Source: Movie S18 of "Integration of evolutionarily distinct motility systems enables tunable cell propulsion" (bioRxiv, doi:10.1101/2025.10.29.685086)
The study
The authors track single M. xanthus cells, rod-shaped bacteria with two surface motility systems: A-motility (gliding, using focal adhesions) and S-motility (twitching, using type IV pili at the leading pole). They vary extracellular calcium and use mutants to test what each system does.

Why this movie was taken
It tests ΔcglB ΔfrzE cells, labelled A-S+ in the frames. They lack the CglB surface adhesin but keep the A-motor complex and pili; loss of FrzE abolishes directional reversals. Six panels show full fields at 0, 0.4, 0.7 mM (top) and 0.9, 2, 4 mM CaCl₂ (bottom), in a chitosan-coated microfluidic chamber. The display is tracking output on black: cell shapes appear to be segmentation masks from phase contrast, with colours probably only telling cells apart. Lines are paths of leading pole, lagging pole and cell centre, colour-coded by time in the sister movies. Those were tracked every 1 s and play at about 50× real time; probably the same here. No clock or scale bar is visible.

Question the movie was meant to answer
Do cells without the CglB adhesin move, and does their movement depend on calcium concentration?

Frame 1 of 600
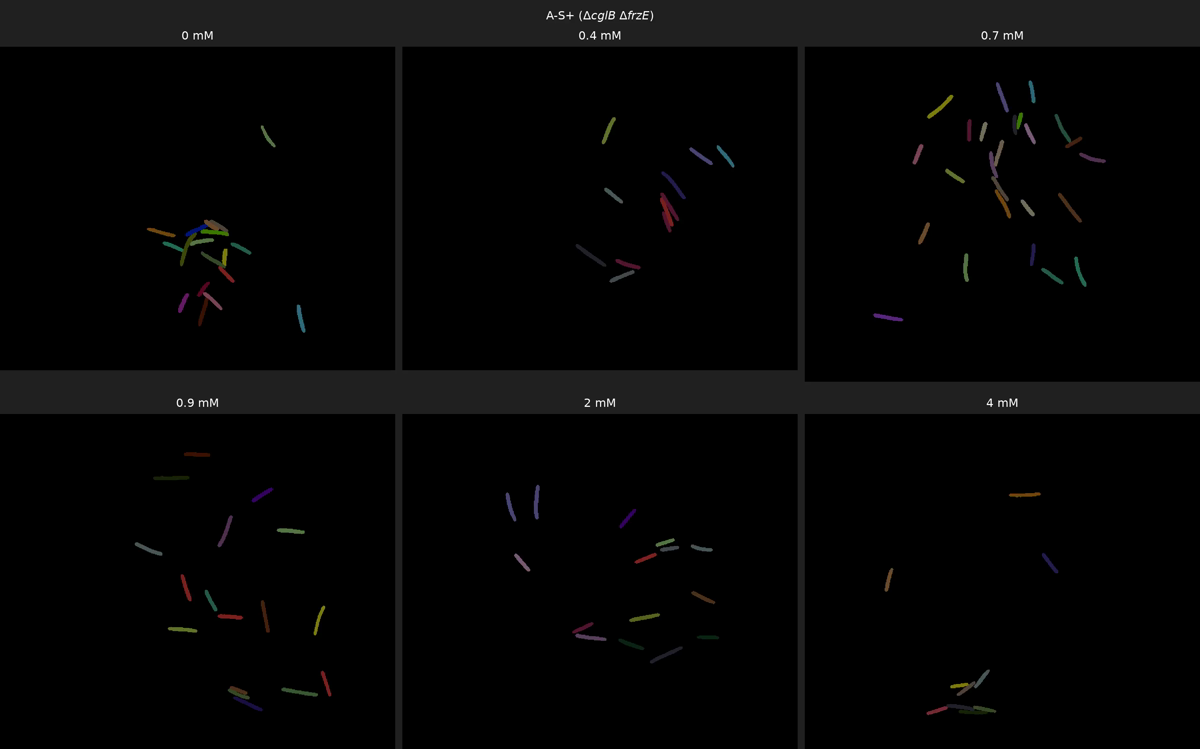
These rod-shaped Myxococcus xanthus cells can draw on two surface engines, and the deletion of cglB should cripple one of them. In A-motility, Agl–Glt complexes assemble at the leading pole and are driven rearward along the cell; where they grip the substrate through the outer-membrane adhesin CglB, the cell glides forward. Without CglB, the motors may still run but should push poorly, like wheels without traction. In S-motility, type IV pili extend from the leading pole, attach and retract, pulling the cell; these cells keep that machinery. FrzE normally relays signals that swap the leading and lagging poles, so its loss should leave each cell with fixed polarity, making net travel easier to read.

The calcium series asks whether pili alone can move cells on chitosan, and whether calcium still matters without CglB. Calcium might act on pilus attachment, surface polymers or general adhesion.

At this starting point cells lie in many orientations, mostly singly, with closer groups at 0 and 4 mM. No paths have accumulated, so neither movement nor the leading pole can be judged. Tracked cell numbers differ between calcium levels, but one field each, possibly filtered by tracking, cannot measure attachment.

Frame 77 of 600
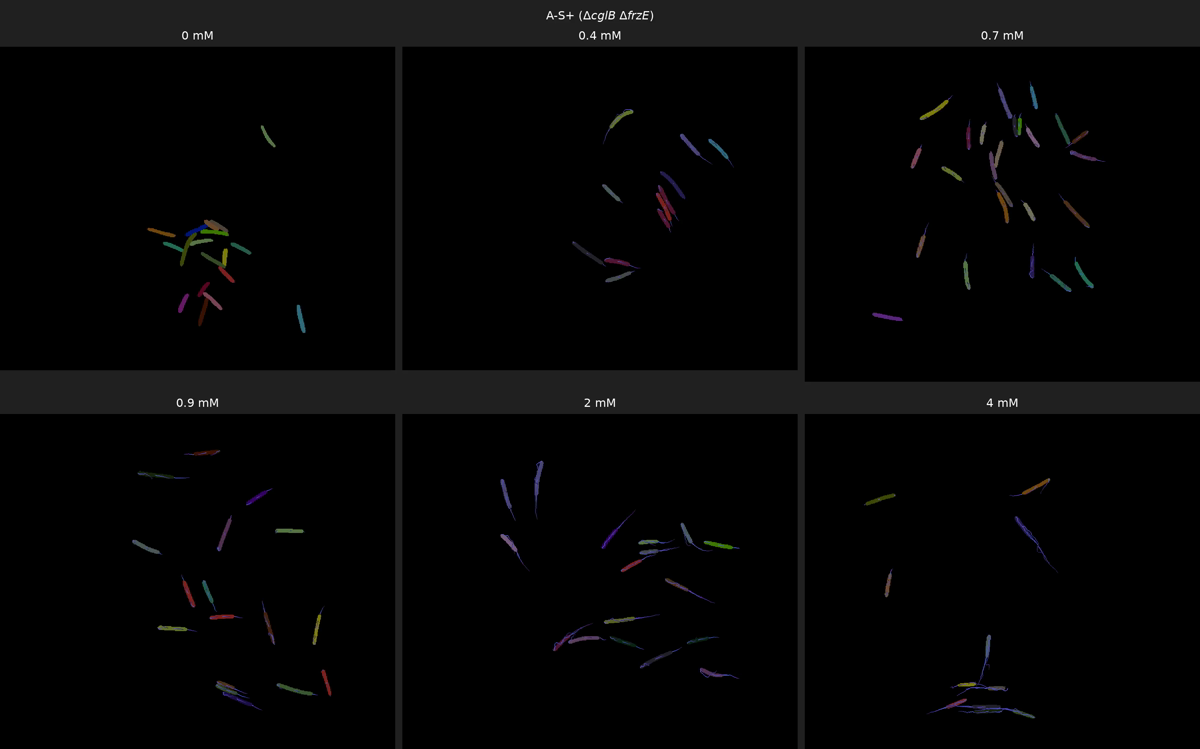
Cells lacking CglB do move, and so far their travel depends strongly on calcium. Without it they stay where they were, isolated cells and clustered ones alike, so crowding does not explain the stillness. They remain on the surface, so what they lack is productive traction rather than attachment. At 0.4-0.9 mM most shift a fraction of a body length, unevenly between cells. At 2 and 4 mM many leave trails approaching or exceeding a body length, which is several µm per minute if frames are 1 s apart.

Type IV pili are the likely engine: calcium might help them hold chitosan or help them work, and these masks cannot separate the two. Movement follows each cell's long axis in differing directions, which argues against flow alone despite a leftward tendency at 2 mM. There one cell swings steeply, as pili pulling to one side could cause. I see no clear reversals, consistent with FrzE loss. The cells newly tracked at 2 and 4 mM first appear at the sides of the tracked area, so they more likely moved in than landed.

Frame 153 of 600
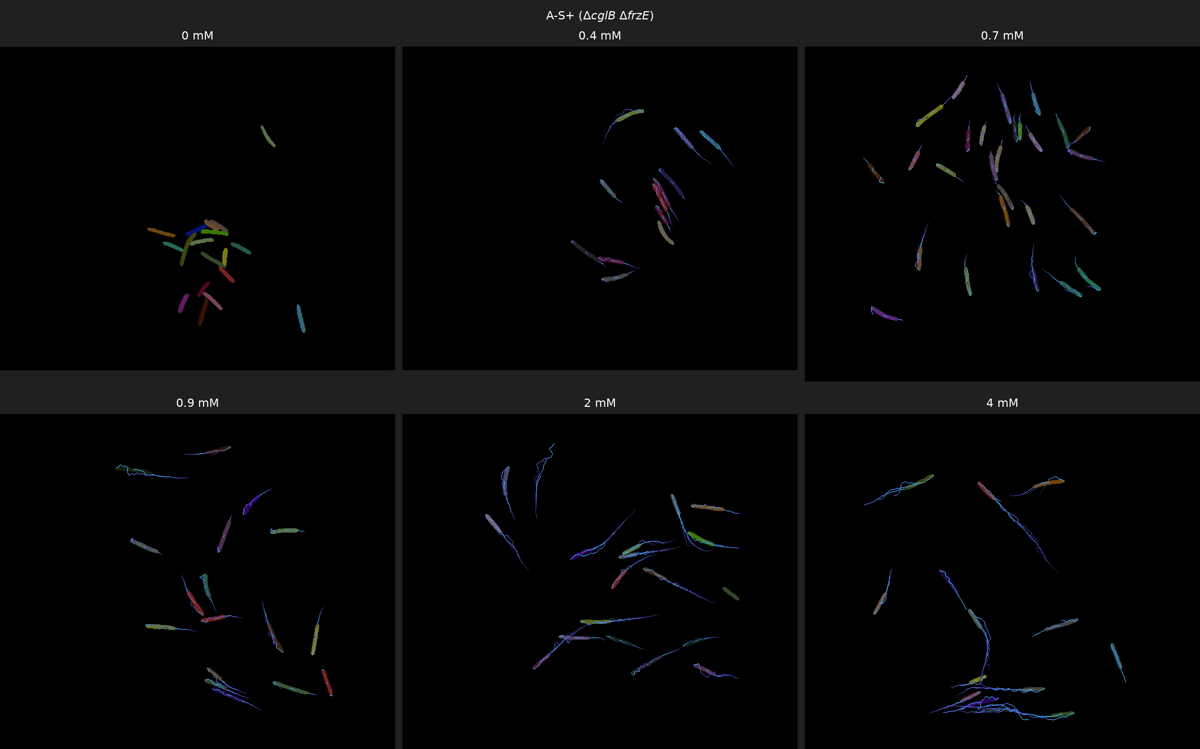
Pili-only movement continues, and calcium separates the cells more clearly. The calcium-free field adds no new evidence: its recording starts over at about frame 100, so its stillness has been shown for only about 100 s, too short to rule out a slow start. At 0.4-0.9 mM most cells creep a further fraction of a body length, with some barely progressing. At 2 mM and especially 4 mM many keep travelling; the fastest 4 mM cell adds nearly two body lengths.

Flow now explains this even less well: at 4 mM cells in the same field travel in opposing directions, although 2 mM keeps its leftward tendency. The pole tracks weave and loop, as where one 4 mM cell's front swings before it runs on, while other cells follow broad curves. Successive pilus pulls from different angles would probably do this, though mask jitter adds some raggedness. I still see no sustained reversals.

Calcium probably makes pilus pulls more productive, but no pili are visible here. One upward-moving 2 mM cell is gone after its path reaches the edge, so it probably left. A full-length 4 mM cell appears mid-field ahead of an advancing neighbour, and a 0.4 mM cell appears beside its group; these may have landed or only now been segmented.

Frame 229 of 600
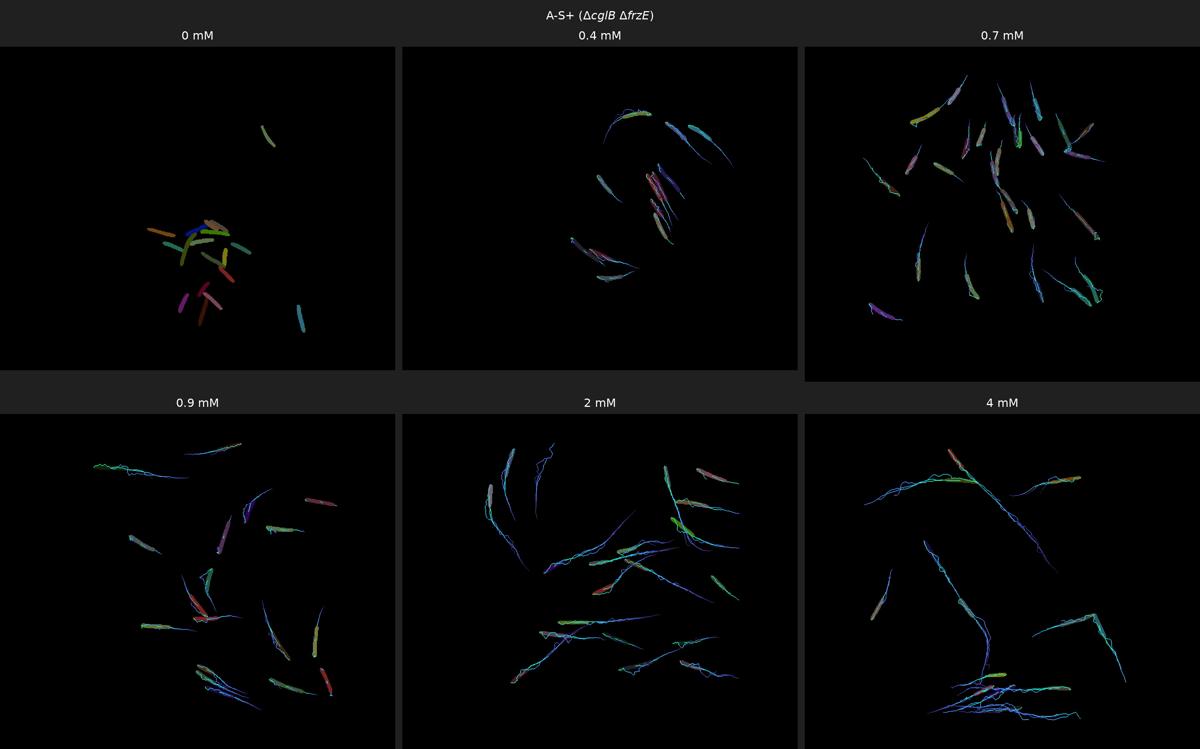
Calcium still sets how far these pili-bearing cells get where movement can be followed. At 0.4-0.9 mM most creep only slightly, although one 0.9 mM cell keeps running; the calcium-free field only replays its short, motionless recording. At 2 and 4 mM many cells add half a body length or more, and the 4 mM cell on a long straight path gains about one and a half body lengths without turning back. Continued forward travel fits locked polarity without FrzE.

Steering varies more than direction of polarity: a 2 mM cell bends through a smooth arc, while a 0.7 mM cell's front swings out in loops with little net gain. Pili probably grip off-axis there, or the rear stays anchored while the front is tugged sideways.

At 4 mM, two cells advance from different directions and their fronts meet. Pili could grip a neighbour's surface polysaccharide, but chance convergence is equally plausible.

Several 2 mM trails begin along a common boundary, so entry into the tracked area may exaggerate the leftward tendency and explain some new cells.

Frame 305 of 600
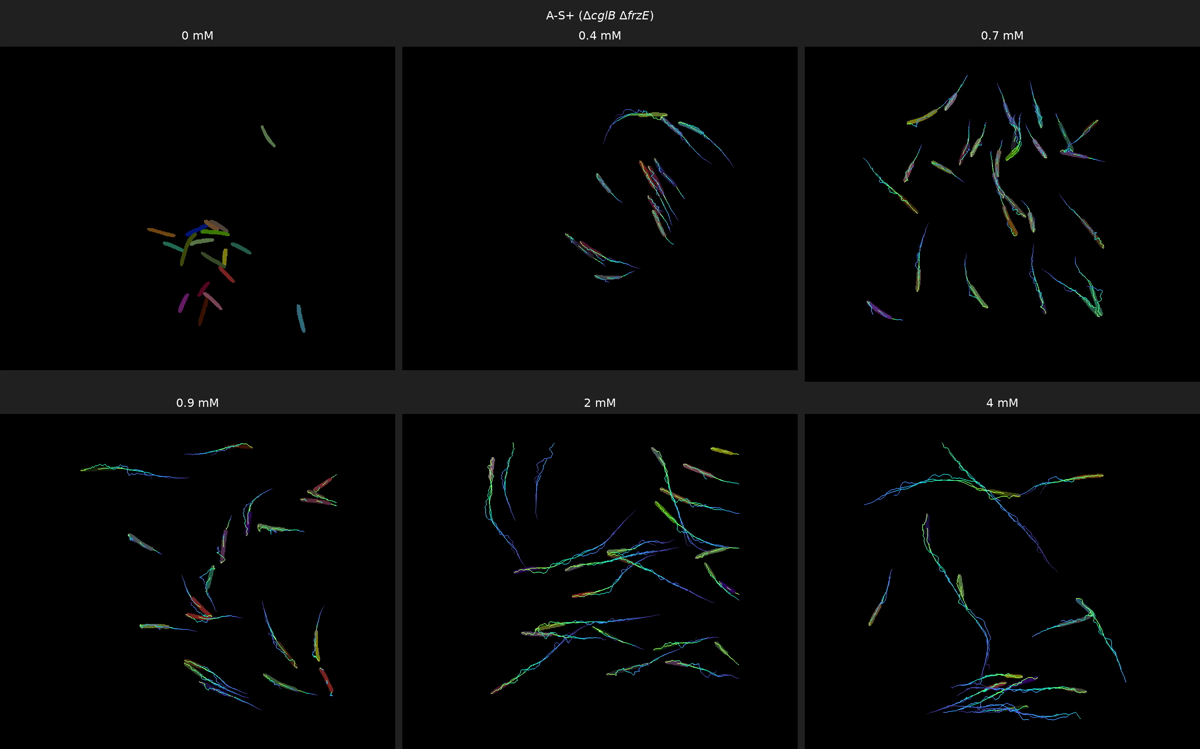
Calcium-dependent travel continues without CglB. At 0.4-0.9 mM most cells only creep, although one 0.7 mM cell gains about half a body length along its axis; the calcium-free field is again the same short still recording. At 2 and 4 mM several cells advance half a body length or more, most continuing in their established direction, as expected if pili stay at one pole without FrzE. One central 4 mM cell, which had been advancing behind another, now swings its front away from that cell's path.

Pace still differs between neighbours under the same calcium. At 4 mM one cell runs across a path another had crossed, whereas the two cells that met front to front make little further progress, perhaps because their pili hold each other or their bodies obstruct.

The upward-moving cells at 2 and 4 mM disappear where their paths reach a common boundary, so these probably left the tracked area rather than detached. Because fast cells leave, those remaining may under-represent high-calcium movement.

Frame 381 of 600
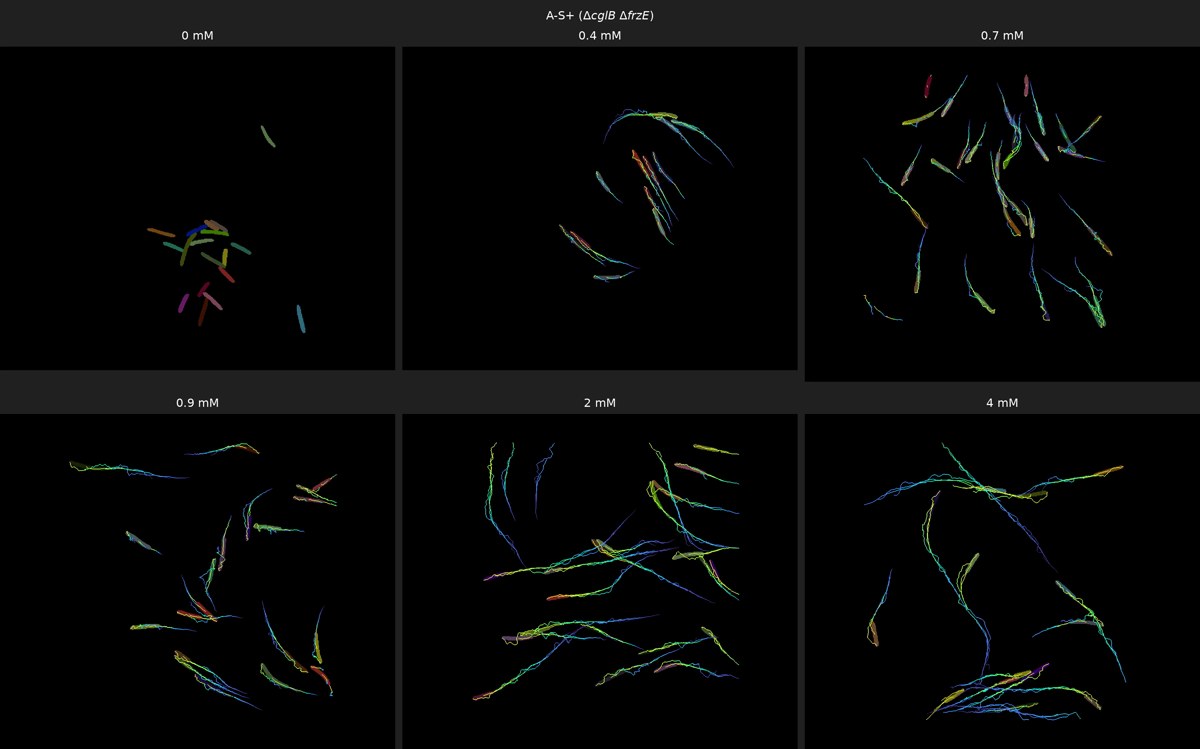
Pili-driven cells at 2 and 4 mM are now changing heading as well as moving forward. One central 2 mM cell swings its front upward, while neighbouring 2 mM cells in a pair bend with looping pole tracks; at 4 mM a cell's front hooks sideways after a nearly straight run. These are turns led by the front, not obvious pole exchanges, so polarity still looks fixed without FrzE. The probable cause is pili pulling off-axis on a body with little side grip, and losing CglB might weaken that grip further, but no strain with CglB is shown here.

The 4 mM cells that met front to front were not durably locked: one advances past the contact, weakening the pili-tether or blockage idea.

Most cells at 0.4–0.9 mM creep. Two more 2 mM cells go at the upper boundary, while new 0.7 mM cells appear near theirs, fitting entry and exit. One 4 mM cell is instead first tracked mid-field, close beside a running cell, so it may have landed or only now been separated from its neighbour.

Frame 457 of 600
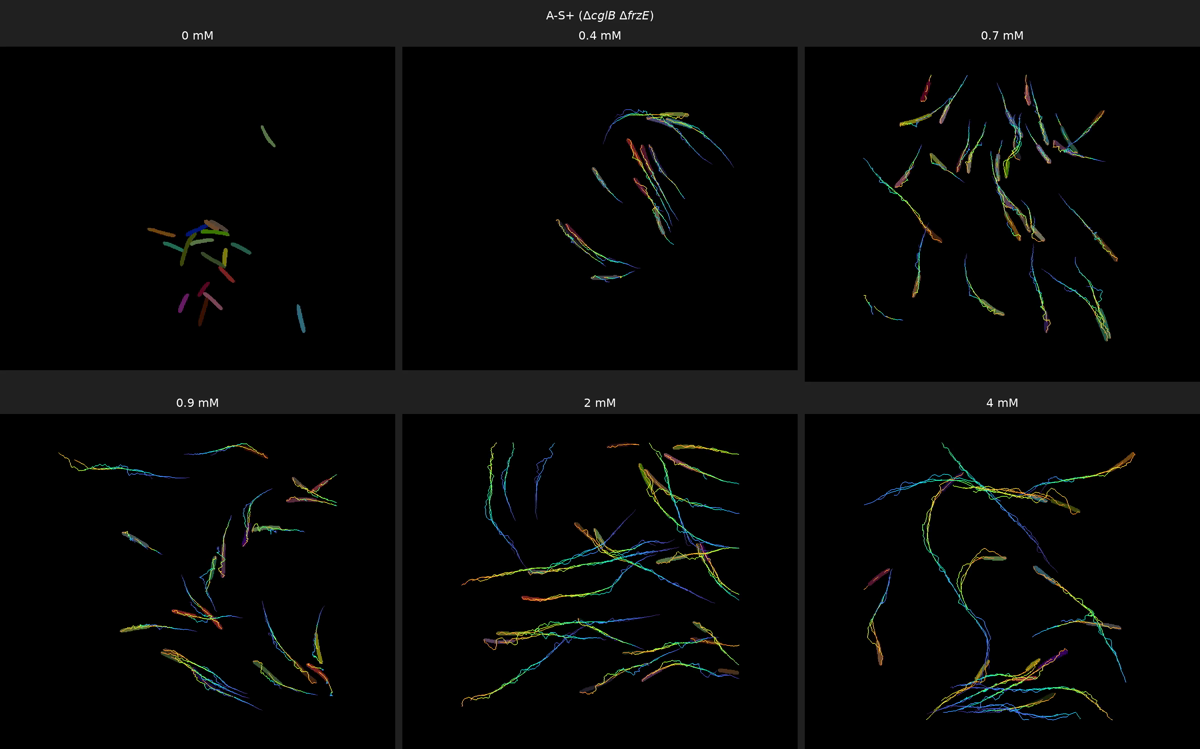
Isolated cells are now steering by front-led turns under pilus power. At 4 mM a central cell has turned from running obliquely to lying almost a quarter turn away: its front bends first and the body then follows along the same arc, without exchanging poles. Pili pulling off-axis at the leading pole would probably do this, and the rear trailing behind still fits fixed polarity without FrzE.

These cells travel well apart, although S-motility on agar typically depends on neighbours and their exopolysaccharide. In other work the pilin PilA recognises glucosamine in that polysaccharide (PMC12691611); chitosan is built largely of glucosamine, so the coating may stand in for it. Chitosan does not make calcium irrelevant, because pace on it still differs between calcium levels.

Most cells at 0.4–0.9 mM only creep, while several at 2 and 4 mM gain half a body length or more. The running 0.9 mM cell and two leftward 2 mM cells have disappeared at the field margin, and a new 4 mM cell appears close to its margin, so exit and entry remain likelier than detachment and landing.

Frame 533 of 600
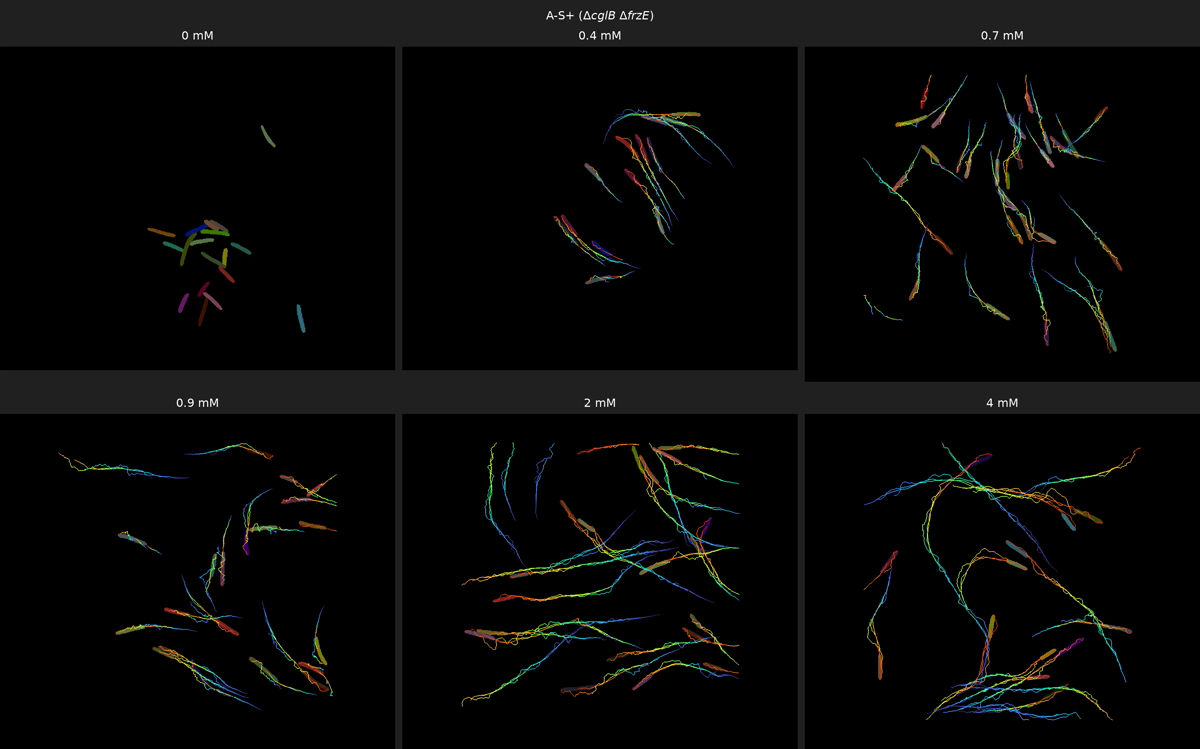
Pili-powered travel still runs at high calcium without CglB, but it is uneven. One 2 mM cell gains about a body length leftward, while another at the left end of its path adds looping pole tracks and little net advance. Both share chamber and calcium, so pace probably also depends on how many pili grip, and from what angle, or on how firmly the body sticks.

At 4 mM a cell moves about one and a half body lengths out of the lower group and runs close to an earlier cell's path. M. xanthus can follow deposited trails in other work, but one overlap could be chance. The 4 mM cell at the upper corner has exited.

At 0.4–0.9 mM most cells creep, though one 0.7 mM cell clearly advances. No sustained reversal is evident. A cell newly tracked inside the 0.4 mM group does not fit margin entry; it may have landed or only now been segmented.

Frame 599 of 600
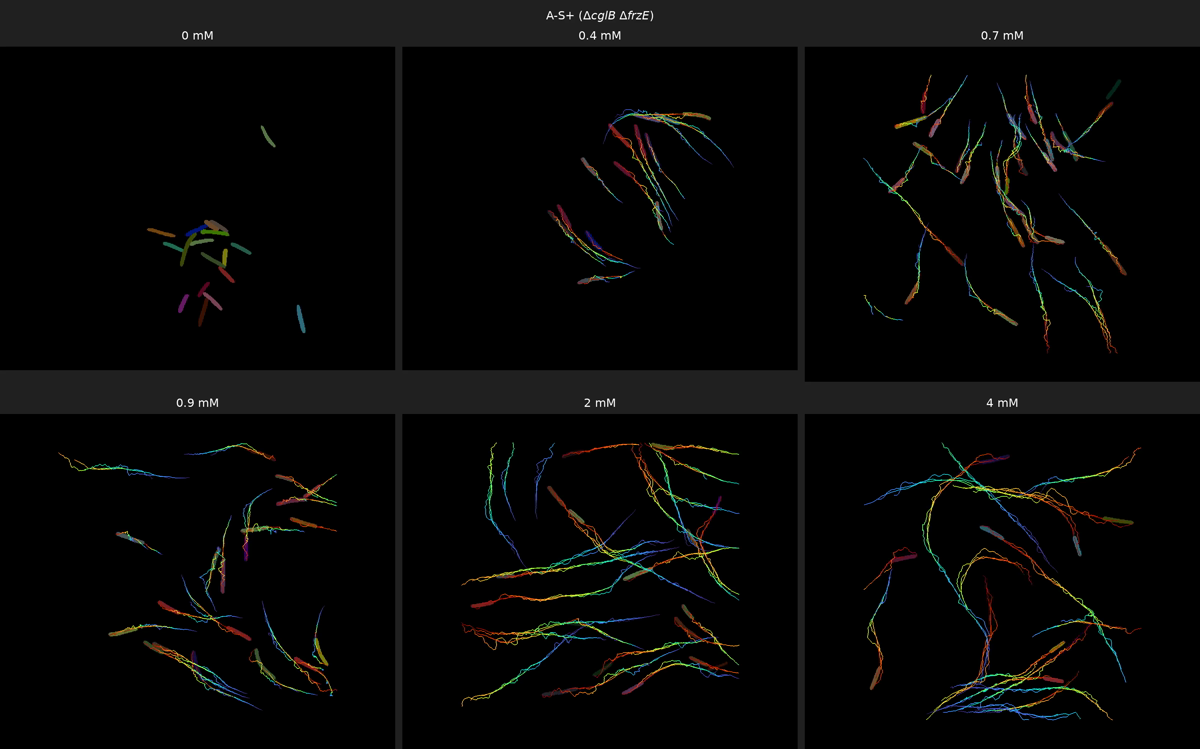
Cells without CglB are still moving at the end, and calcium still sets how far they go. At 0.4–0.9 mM slow steps have added up to one to three body lengths for many cells, typically 0.16–0.19 body length per minute at 1 s per frame. At 2 and 4 mM the typical pace is about 0.5, and the longest paths cover several more body lengths. More calcium therefore mainly raises pace. The calcium-free cells show no displacement, but only in one recording of about 100 frames, replayed throughout, so a need for some calcium is likely rather than proven here.

Steering continues by the front. One 4 mM cell swings from an oblique heading to nearly sideways, and another turns steeply beside a neighbour that runs straight on, as off-axis pilus pulls would probably produce. I see no clear reversals.

Two 0.7 mM cells, several 2 mM cells and one 4 mM cell leave at the margins. Several 4 mM masks drop out mid-field in this frame but are back in the next, so those cells did not detach.

CglB is thus dispensable for this movement. Type IV pili remain the likely engine, but proving it needs a pilus-less mutant.

